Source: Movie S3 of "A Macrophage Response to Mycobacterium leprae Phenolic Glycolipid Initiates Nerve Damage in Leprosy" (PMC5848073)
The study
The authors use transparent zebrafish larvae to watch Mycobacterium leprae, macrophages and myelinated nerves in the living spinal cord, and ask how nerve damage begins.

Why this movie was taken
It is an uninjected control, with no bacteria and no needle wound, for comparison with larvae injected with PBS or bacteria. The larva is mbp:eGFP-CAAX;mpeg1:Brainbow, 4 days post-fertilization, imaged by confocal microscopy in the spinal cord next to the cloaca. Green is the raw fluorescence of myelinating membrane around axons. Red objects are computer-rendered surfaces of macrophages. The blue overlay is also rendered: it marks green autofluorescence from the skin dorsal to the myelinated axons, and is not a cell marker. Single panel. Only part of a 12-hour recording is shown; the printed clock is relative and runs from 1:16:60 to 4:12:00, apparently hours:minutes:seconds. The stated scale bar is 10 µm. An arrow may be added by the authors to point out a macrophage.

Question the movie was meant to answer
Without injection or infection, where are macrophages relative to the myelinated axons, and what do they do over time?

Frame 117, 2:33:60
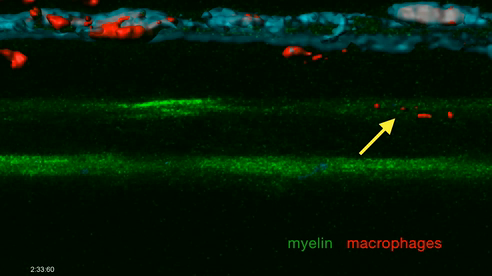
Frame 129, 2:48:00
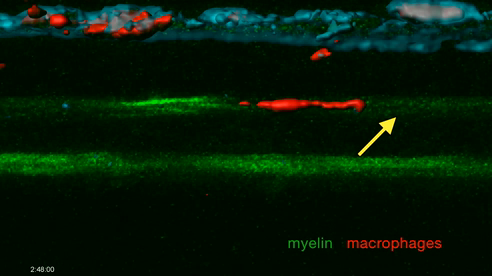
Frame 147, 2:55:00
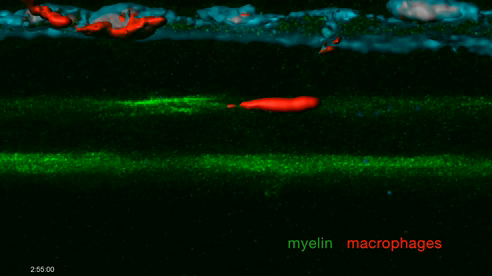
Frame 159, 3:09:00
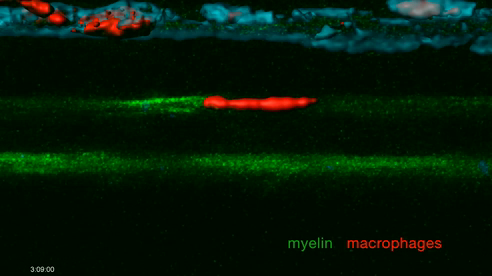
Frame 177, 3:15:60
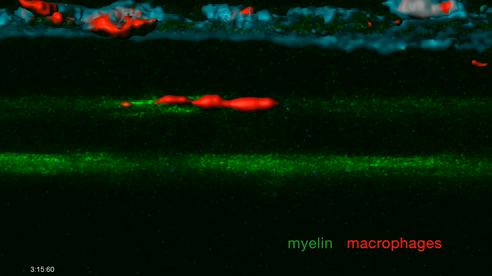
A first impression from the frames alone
The patrolling macrophage almost stops at the border of the bright myelin stretch, thickens there, then crosses quickly. Seen: by eye, the front covers about one sixth of the field width in single 7-minute steps on the faint tract (2:26:60 to 2:40:60). It then gains only about 7% of the field over the 21 minutes from 2:48:00 to 3:09:00, as it reaches the border of the bright stretch. The rear also makes almost no net progress from 2:55:00 to 3:09:00, and the cell becomes a short, thick spindle. By 3:15:60 the front has again jumped about one sixth of the field, and the rear follows by 3:23:00. The notes describe each stroke but not this slow-fast pattern or its match to the myelin border. Inference: the border may be a local cue, such as a sheath end, glial cell body or change in adhesion, or a physical obstacle that makes the cell pause before entering. A single pass could also be the ordinary stop-and-go of macrophage crawling.

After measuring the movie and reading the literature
Visiting macrophage pauses once beside bright myelin patch
In one uninjected zebrafish larva, one macrophage crawling along a nerve tract held back for about 20 minutes beside a brighter patch of myelin and then moved on; this single pause fits ordinary extend, gather and go crawling, and tests for a link to the myelin edge found none.

The boldest claim kept is small: one macrophage, in one pass through one uninjected larva, slowed for about 20 minutes. The test that matters, repeat visits with sheath ends, nodes and glial bodies labelled, cannot be run on this material. The tests that could be run do not support a myelin-edge effect.

What is seen: the cell enters the dorsal myelinated tract from the right and leaves on the left. Time points are 7 minutes apart, each repeated for about ten frames. After drift correction the leading tip advances 83, 83, 49, 11, 7, 15, 81, 47 and 43 px, at all three colour thresholds. The rear makes no net progress from 2:55 to 3:09. So the timing in the first reader's note is right.

The rest is weaker. During the pause the tip is on the fading shoulder of the bright stretch and the body mostly in the darkest part of the tract. Thickening is not special to the pause: maximum thickness is 14 px there and 14 px again after crossing. Before 2:48 only fragments are drawn (42 to 214 px, against 700 to 1000 px later), so the fast approach is partly a rendering effect.

Step size does not follow local green or its rise in this pass (n = 9), or in one pass each from Movies S5 and S7; the steepest rise coincides with the 81 px leap. Sliding the pause along the tract gives an equal rise in 10% of placements, and the three slowest steps fall together in 8% of shuffles. Neither excludes a cue; neither shows one.

The simplest reading is one crawling cycle: a thin process runs ahead, the tip waits while the body comes in, then both move on. A red object in PBS Movie S5 hovers and then advances 94 px, but a fragment lay ahead of it, so that jump may partly be a linking error, and both it and the S7 cell were beside injection sites. The other uninjected movie, S4, has no such passage. Cause and mechanism are untested.

The paper reports patrolling in uninjected larvae and slowing of infected cells; Figure 5 gives mean speeds from infected larvae; Figure S4 and the supplement add nothing on tracks. Zebrafish macrophages are known to switch shape repeatedly as speed changes (PMC8115330), and mouse microglial tips linger at nodes (PMC8410814). What is left as new is a single example on a myelinated tract: a real, probably ordinary, pause.

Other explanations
(1) Local cue or obstacle at the sheath edge: about 10%. For: the tip creeps up the green gradient and leaps near half-maximum, 1 of 1 dim-to-bright edge. Against: no association with green or its slope in this pass or in S5 (rho 0.09) or S7 (rho 0.14); in S7 the hesitation falls where green decreases; the steepest rise (30 units, starting x=227) coincides with the 81 px leap, not with a stop; no marker for nodes or glial bodies.
(2) Cue or resting place in the dark gap, where the body sat: about 5%. For: body mostly within the darkest stretch for three time points. Against: n = 1; the dimness may reflect depth or curvature.
(3) Rendering or depth artefact as the main cause: about 10%. For: drawn area rises from 42 to 1000 px, which inflates the contrast between fast approach and pause and any thickening. Against: slow and fast steps from 2:48 onward hold at three colour thresholds, though these cannot test the authors' own surface threshold.
Drift and repeated frames are excluded as causes.

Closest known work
Nearest for the behaviour: PMC8115330 (passages read). Zebrafish embryo macrophages repeatedly switch between round, amoeboid, star-like and elongated shapes within 30 min, with shape change tied to speed (about 2.2-2.4 um/min). Same kind of changing shape and speed; different tissue (AGM), no myelin. What is left as new: one example on a myelinated tract in an uninjected larva.
Nearest for the border idea: PMC8410814 (passages read). Mouse microglial process tips stay near nodes of Ranvier and move about half as fast there in remyelinating slices, but speed was unchanged at nodes in myelinated slices. Differs: process tips of microglia, labelled nodes, slices.
PMC5848073 (opened): source; patrolling, elongation and slowing of infected cells, no pause in an uninjected larva.
PMC7917198 (passages read): macrophage track measures after wounding; no myelin.
PMC6551421 (search abstract only): microglial contacts on nodes and sheaths in fixed rat tissue.

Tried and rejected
Against a border cue: no correlation of step with green or its slope in S3, S5 or S7. Against ordinary crawling: three slowest steps adjacent in 8% of shuffles; only 10% of placements give an equal rise, suggestive at most because the place was chosen after seeing it. Against my S5 comparison: possible object-linking error at the 94 px jump and a small green maximum at the hovering site.
A window-overlap test returned 7 of 7 for every zone set: no power, not used. Border half-maximum tracking fails while the cell covers the stretch (3:16-3:30), so the cell-free profile was used. No absolute speeds: no scale bar was measured in this clip. S6 component lists mix several cells; S8 was only viewed as a time-position plot.

